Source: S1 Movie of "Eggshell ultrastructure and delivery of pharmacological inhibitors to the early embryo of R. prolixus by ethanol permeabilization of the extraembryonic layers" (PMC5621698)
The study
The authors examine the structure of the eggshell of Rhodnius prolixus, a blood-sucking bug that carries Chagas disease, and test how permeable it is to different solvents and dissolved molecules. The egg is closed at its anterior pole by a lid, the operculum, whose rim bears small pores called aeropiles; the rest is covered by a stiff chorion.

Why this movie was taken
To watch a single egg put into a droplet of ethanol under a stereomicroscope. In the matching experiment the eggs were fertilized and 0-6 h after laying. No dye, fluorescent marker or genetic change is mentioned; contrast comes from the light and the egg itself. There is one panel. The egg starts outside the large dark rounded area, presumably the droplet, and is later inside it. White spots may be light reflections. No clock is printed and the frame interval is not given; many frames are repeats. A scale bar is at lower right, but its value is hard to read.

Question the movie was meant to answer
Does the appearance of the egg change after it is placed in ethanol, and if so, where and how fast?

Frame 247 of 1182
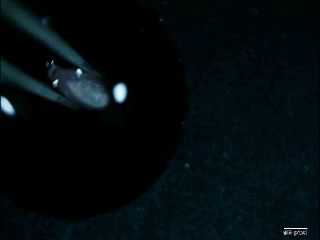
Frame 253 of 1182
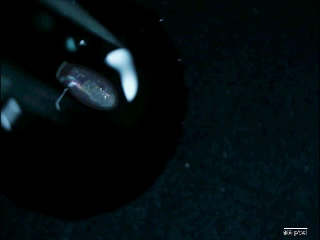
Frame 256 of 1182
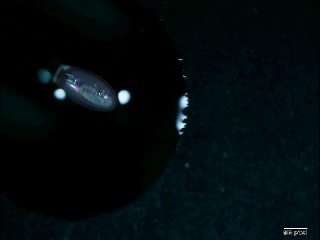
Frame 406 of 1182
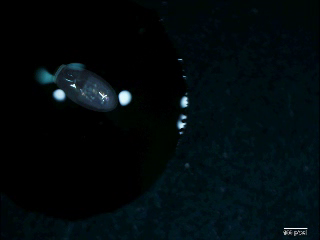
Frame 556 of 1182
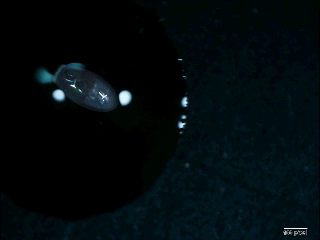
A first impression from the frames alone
A single clearing front starts at the lidded end and sweeps back, as if the chorion holds one connected air layer opening near the operculum. Seen: the wetted shell darkens first behind the collar. One edge then moves back, from about 15% of the collar-to-pole distance near frame 257 to 40% near 405, half near 515 and about three-quarters near 1080. The flanks ahead of it stay pale although they are in the same liquid. Established: filling air spaces with a liquid of closer refractive index reduces scatter, and aeropiles lie at the lid rim. Inference: ethanol displaces air lengthwise inside the shell and does not soak through the side wall. Local grip damage near the collar, or soaking of the chorion material from that end, is not excluded.

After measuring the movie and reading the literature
Ethanol clears bug eggshell from lid end
In the one kissing-bug egg filmed, dropping it into ethanol made one clearing edge start near the lid and slow as it moved back over about three-quarters of the shell, which the source paper already reports as ethanol entering through the lid; that ethanol replaces air inside the shell is plausible but untested.

Two limits come first. This is one egg in one movie, and the tests that would prove the path (sealed lid, pierced shell, tracer, sections) were not filmed. One test I could run, edge width, came out against a simple sharp filling front.

The egg of Rhodnius is closed by a lid whose rim carries the only pores the authors could find. The first reader saw the shell clear from that end backward in ethanol. In 1 of 1 egg this is confirmed: a transverse edge lies at 0.20 of the collar-to-pole distance at frame 269, 0.425 at 405, 0.51 at 515 and about 0.74 at 1080. A tracker without a guide curve agrees in 4 of 4 stripes from frame 355 to 805 but is uncertain at both ends. Egg and substrate are stable.

The upper flank, already wet, stays pale until the edge passes. The lower flank does not: it loses nearly half of its final change beforehand. Mottled highlights vanish in order along the egg, but 7-96 frames ahead of the fitted edge. An outer film or meniscus could explain this early fading.

I first read the edge as staying sharp. That set of fits had been screened in a way that favours narrow edges. Fits not screened by width broaden from about 1 px to about 3 px or more. Broadening fits diffusion or soaking as well as uneven filling, so the air reading is lowered to about 55%. A lengthwise path inside the shell from the lid end remains likely, about 80%, because the outside is wet all along and the paper shows a porous inner layer and a gap. Which layer, and whether entry is through aeropiles or the lid seam, is unseen. Forceps damage is unlikely but not excluded.

The edge slows with an exponent of about 0.33-0.45, below simple square-root behaviour; uniform filling models failed. Trapped air, wax dissolving or uneven thickness could be the cause; none was tested.

The core finding is in the source paper: text and Fig 4 describe and mark a solvent front from the operculum. All seven figures and S1 Fig were opened. The text read does not mention air replacement or plot the motion. It says the front reaches the posterior pole in about 30 s; here the last quarter is essentially uncleared at the end. Searches found no other report, and Beament's older work could not be opened. This is a sound but ordinary result, already published in outline.

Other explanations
1. Ethanol soaking or diffusing through shell material, or mixing with fluid already in the inner gap, from the lid end: about 25% (raised). For: same direction; the edge broadens. Against: exponent below the 0.5 of simple diffusion; the outer wall is wet along its length, so an internal path is still needed; diffusion alone does not explain the loss of whiteness as directly as air replacement does.
2. External film creeping over an egg whose top stands above the liquid: about 12%. For: meniscus-like reflections, fading of the central highlight and of the lower flank ahead of the edge. Against: the edge crosses both flanks transversely, whereas a drying or wetting crest should shrink toward the midline. Part of the early fading is probably this even if the front is internal.
3. Forceps damage near the collar: about 5%. For: the egg was gripped; no untouched egg. Against: tips lie along the mid to posterior flank at pick-up, and the front is not visibly one-sided; a hole close to the narrow collar could still become ring-like.
4. Drift, focus, lighting or compression: about 3%. Substrate and egg are stable; repeats every 14-16 frames and key-frame jumps do not move an edge.

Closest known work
Nearest paper opened: PMC5621698, the source. Same: front, start at the lid end, lengthwise path. Left as new: only the measured slowing, the broadening edge and the uncleared last quarter in one egg, and the untested air reading.
PMC7888535 (opened, keyword passages): chorion structure after ATG3 depletion; cites Beament 1948 and the source on permeability; no ethanol front in the passages returned.
PMC11070790 (opened, keyword passages): eggshell after Sec16 knockdown; no ethanol front in the passages returned.
PMC13409908 (opened, keyword passages): review placing Rhodnius aeropyles and micropyles at the operculum; no filling front in the passages returned.
PMC2792769 (not opened, abstract only): cockroach egg respiratory structure.
Beament's 1940s papers are cited by the source for wax removal; not found by the searches. From memory, unchecked: Beament and Tuft discussed liquid penetration and air in this shell, so the air reading is probably old.

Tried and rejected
1. Unconstrained step search gave meaningless exponents (0.1 and negative) because highlights and reflections were picked up.
2. Keeping 369 of 494 points near a 0.36 power-law guide gave 0.365; partly circular. Replaced by a guide-free tracker: 0.34-0.43 at time zero 245.
3. The claim that the edge stays sharp: withdrawn. It rested on fits screened by step and width (15 of 24 kept, only 2 after frame 515). Fits not screened by width broaden. Some of that could come from curvature of the edge inside a 3-4 px stripe and from the width conversion, which assumes exponent 0.36; fits at 0.70 and beyond have small drops, and two end fits (lower and upper 0.78) and upper 0.22 are unusable.
4. The claim that both flanks wait: narrowed to 1 of 2.
5. Square-root filling models fitted poorly; square root plus offset had rms 0.017 L against 0.011 L for a power law with the same points.
6. Matching Fig 4 times to frames: only panel A could be bounded (before about frame 285). Time scale left open.
7. Nine searches found no second report of the front.

